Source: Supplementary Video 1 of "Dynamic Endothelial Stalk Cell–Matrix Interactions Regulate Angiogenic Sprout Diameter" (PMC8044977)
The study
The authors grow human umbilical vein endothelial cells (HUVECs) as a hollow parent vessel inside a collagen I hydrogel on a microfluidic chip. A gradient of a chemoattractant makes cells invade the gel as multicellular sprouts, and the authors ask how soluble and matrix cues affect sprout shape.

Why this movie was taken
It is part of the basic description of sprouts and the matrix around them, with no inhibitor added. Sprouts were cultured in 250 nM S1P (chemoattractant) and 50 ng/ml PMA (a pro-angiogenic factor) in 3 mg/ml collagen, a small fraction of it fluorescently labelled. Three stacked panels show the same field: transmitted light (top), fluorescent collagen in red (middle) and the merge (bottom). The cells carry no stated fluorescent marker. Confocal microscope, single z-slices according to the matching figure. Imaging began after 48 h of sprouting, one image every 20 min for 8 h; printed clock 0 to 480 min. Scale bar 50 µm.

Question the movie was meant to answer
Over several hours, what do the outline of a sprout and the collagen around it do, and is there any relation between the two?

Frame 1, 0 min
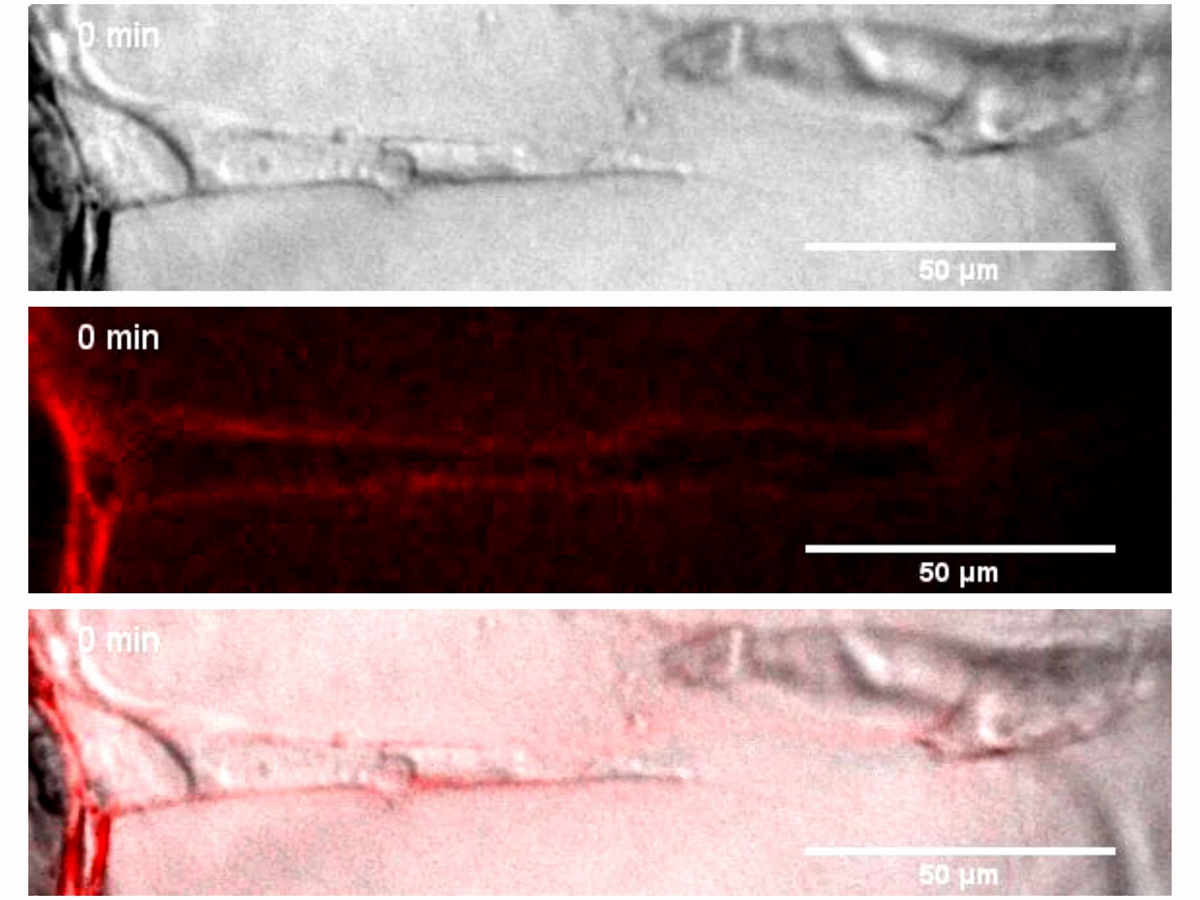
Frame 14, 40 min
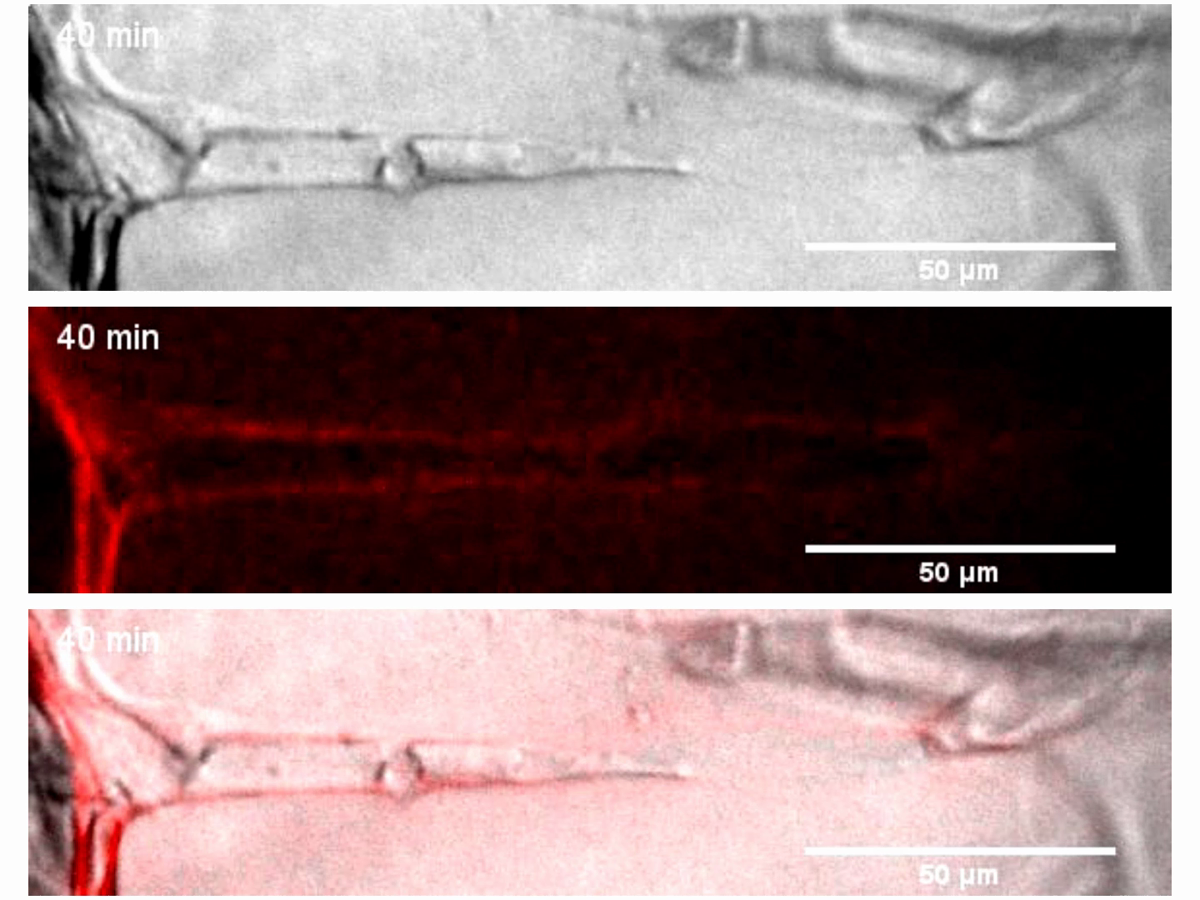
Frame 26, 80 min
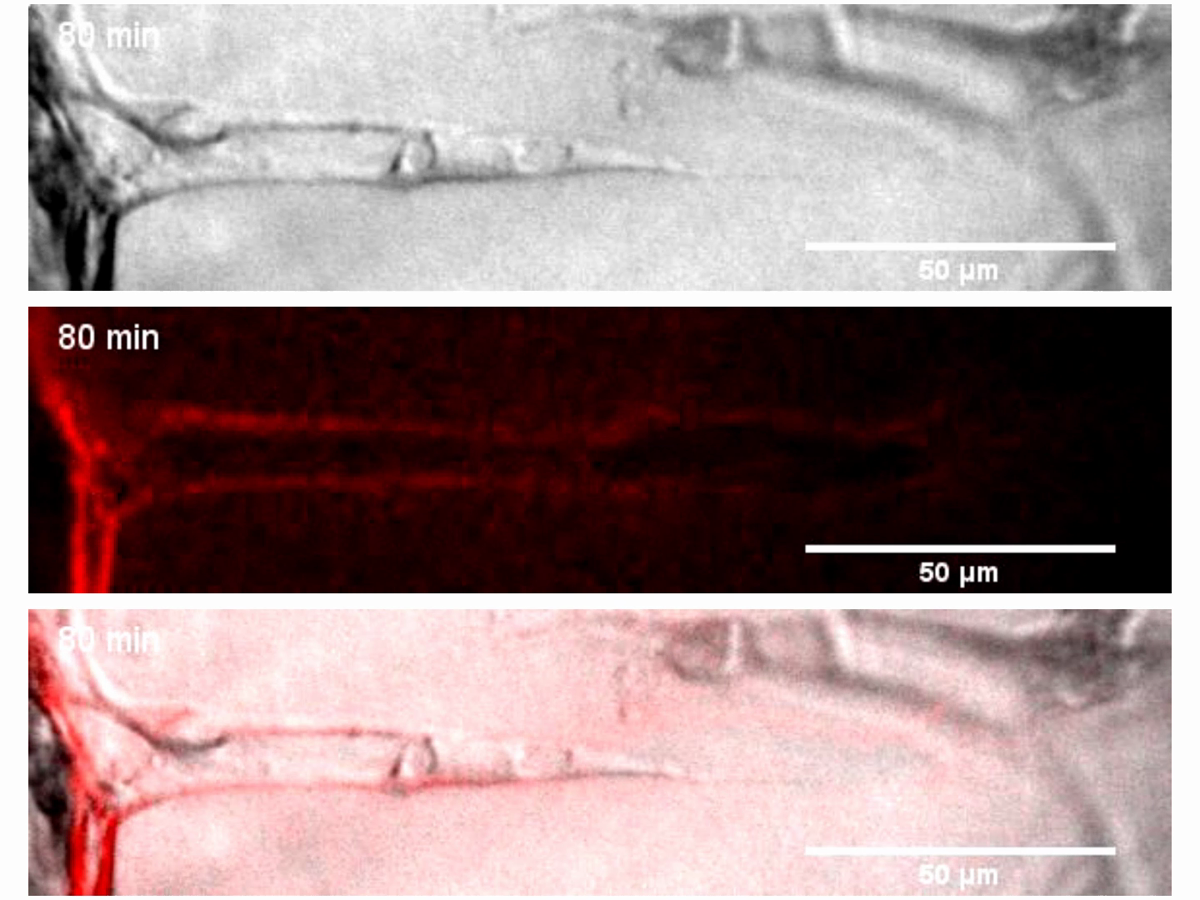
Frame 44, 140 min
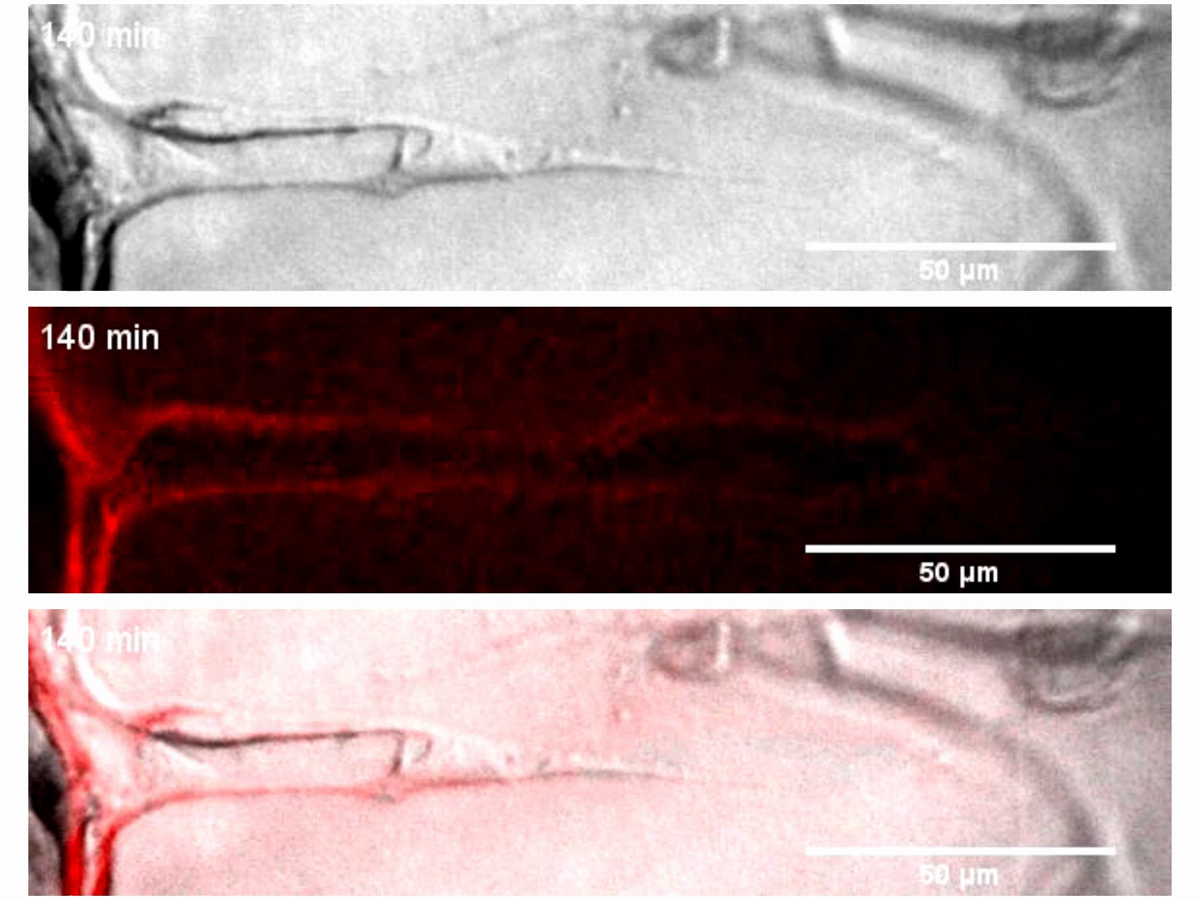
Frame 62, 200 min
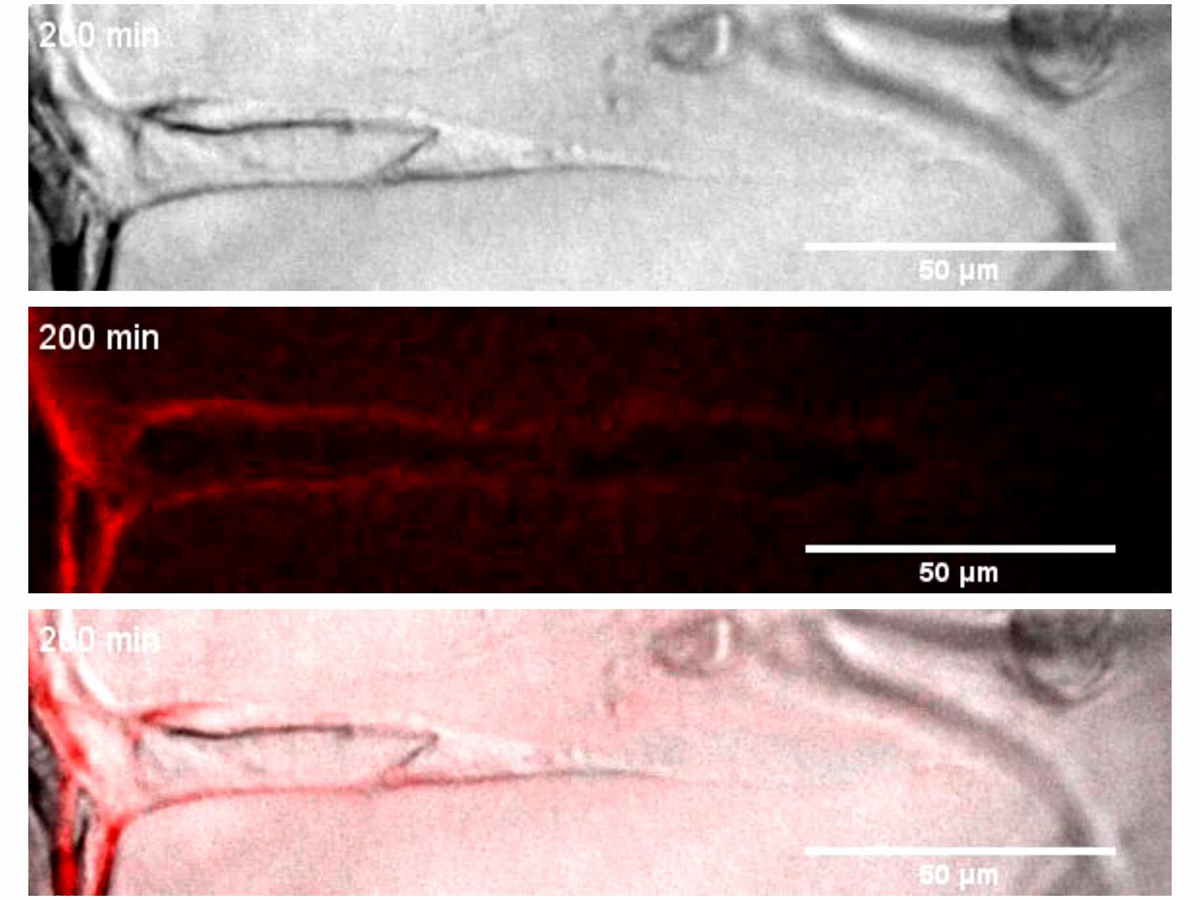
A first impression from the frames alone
A fixed knot on the stalk drifts vesselward with the gel while the internal partition slides away from it tipward. Seen: a small dark thickening on the upper dark edge can be followed from 0 to about 440 min. It moves slightly tipward until about 80 min, then several µm vesselward, the same sense as the gel landmarks. It remains visible after the dark edge around it fragments at 340-380 min. The partition moves the opposite way, so the knot-to-partition distance grows from roughly 13 µm at 140 min to roughly 25 µm at 440 min (estimated from the contact sheets). Inference: if the knot belongs to the cell behind the partition, that cell is not moving forward as a unit. Its rear stays anchored to the matrix while its front boundary extends, or a lumen grows forward past stationary membrane. If the knot belongs to an overlying cell or the tip cell, the partition is sliding along a stationary neighbour. The earlier notes did not use this internal fiducial, and it constrains the follower-cell versus lumen question. The knot could be a junctional spot, a midbody remnant, an adhesion or a trapped particle.

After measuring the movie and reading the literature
Still spot while sprout's inner cross-wall advances
In the one blood-vessel sprout filmed without a drug, a small dark spot on an inner line stays almost still relative to the gel while a cross-wall farther along that line advances about 12 to 15 µm towards the tip, so the stretch between them doubles in length.

Said first: the tests that would identify the spot and the cross-wall (a z-stack, membrane, nuclear or lumen label) cannot be run on this file. What follows is one sprout and one spot.

The spot is real. It is seen in 23 of 25 time points, 0 to 440 min, and tracking out and back closes within 1 px. A control shows the limit of that test: of four unmarked points on the same line, three failed to close but one closed as well as the spot.

Its 'vesselward drift' is mostly shared motion. From 80 to 440 min it moves 7.3 µm towards the vessel, but gel, specks, an out-of-plane object and the vessel wall itself move the same way by about 5-8 µm. Corrected, it stays within about 2 µm, after moving 1.4-3.1 µm tipward in the first 80 min. Its steps correlate weakly with the gel, so it is nearly still, not shown to be locked.

The distance to the partition needs no correction: 13.1 µm at 140 min, 25.6 µm at 440 min. Against all five references the partition advances 12-15 µm after 180 min, but unevenly, with 5 of 13 raw steps backward. Before 140 min it is two walls around a small clear body, which then merge.

The new measurement is that the bright collagen edge, at first beside the spot, moves outward by 2.4-3.7 µm relative to four gel or out-of-plane references from 80 to 440 min, while the spot moves 0-1.3 µm. It is thus not simply stuck to the neighbouring matrix. It rides the dark line vertically (r 0.82) more closely than the gel, which favours an object on the line over a particle at another depth; picking a dark minimum biases that test, so the particle stays at about 20%.

A clear, perhaps luminal, space extending at its front is the best explanation; a follower cell extending past a neighbour is close behind. The pixels cannot choose.

Fig. 4B shows the spot and the moved partition without comment, and Fig. 4C the inner line separate from collagen; the text treats diameter and collagen only. The nearest paper, PMC12304211, already describes proximal lumens extending and joining vacuole-like spaces in such sprouts. New here are the still mark and the measured lengthening. The two drug movies offer no counterpart.

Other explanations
1. A follower cell extends its front along or over a neighbour while its rear or side contact stays (about 27%). For: oblique partition, uneven advance, and a second outer dark line at 340-480 min between knot and collagen, as if another layer lies there. Against: no nucleus or label seen, so no cell can be assigned.

2. The knot is a particle or debris above or below the stalk, since transmitted light is not optically sectioned (about 20%). For: near-stationary in x and y relative to the gel after 80 min, does not follow the collagen edge, persists when the line around it fades at 340-380 min, and gel specks look similar. Against: 1.4-3.1 µm tipward motion in the first 80 min, and closer vertical following of the line than of the gel (with the bias noted). It would remove the fiducial but not the partition's advance.

3. Tracker error or different objects (about 3%). Control: 4 unmarked points on the line were tracked out and back. Three failed to close (5, 10, 46 px; minimum match 0.70-0.75); one, 35 px tipward, closed within 1 px with a high match. So closure alone is not proof; the claim also rests on the spot being seen by eye in 23 of 25 time points.

4. Stage drift. Explains most of the knot's raw vesselward motion; cannot double the knot-partition distance.

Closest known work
Nearest: PMC12304211 (opened, passages). On-chip HUVEC sprouts by DIC: a proximal lumen extends towards the tip, or a vacuole-like structure near the tip joins it (9 times in 8 branches). Same: label-free view, clear space advancing or merging. Left as new: a still mark on the boundary, the measured doubling of mark-to-front distance, and the collagen edge leaving the mark.

PMC6119192 (opened, passages): zebrafish endothelial cells move over one another by ratchet-like junction elongation. Close to rival 1; labelled junctions, in vivo.

PMC6594931 (opened, passages): cell mixing and U-turns in aortic-explant sprouts; nuclei, no internal boundary.

PMC8184799 (opened, passages): sprouting then lumen formation on a chip, end-point perfusion.

PMC4610218: listing only, not opened.

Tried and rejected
'TL all' phase correlation includes the changing sprout, runs opposite to every gel patch, and was not used. The vessel wall as a lateral (y) reference disagrees with the other four (it drops while they rise) because the wall changes shape; with it the knot appears to move 1.2 µm outward from 80 to 440 min and the collagen edge 3.6 µm, so the separation holds. Automatic mid-height partition position before about 180 min mixes two walls and is not used. Vesselward drift as gel flow was rejected because the vessel wall shifts too. Simple adhesion to neighbouring collagen was rejected. A second internal spot (x~235) could be followed only to 120 min; at 80 min it was back at its starting x while the knot was 15 px ahead, so not all marks in the stalk move together. A point on the line 35 px ahead of the knot moved only -3 px from 80 to 320 min against the knot's -20; this fits lengthening spread along the line, but the point has no distinct feature and is not relied on.

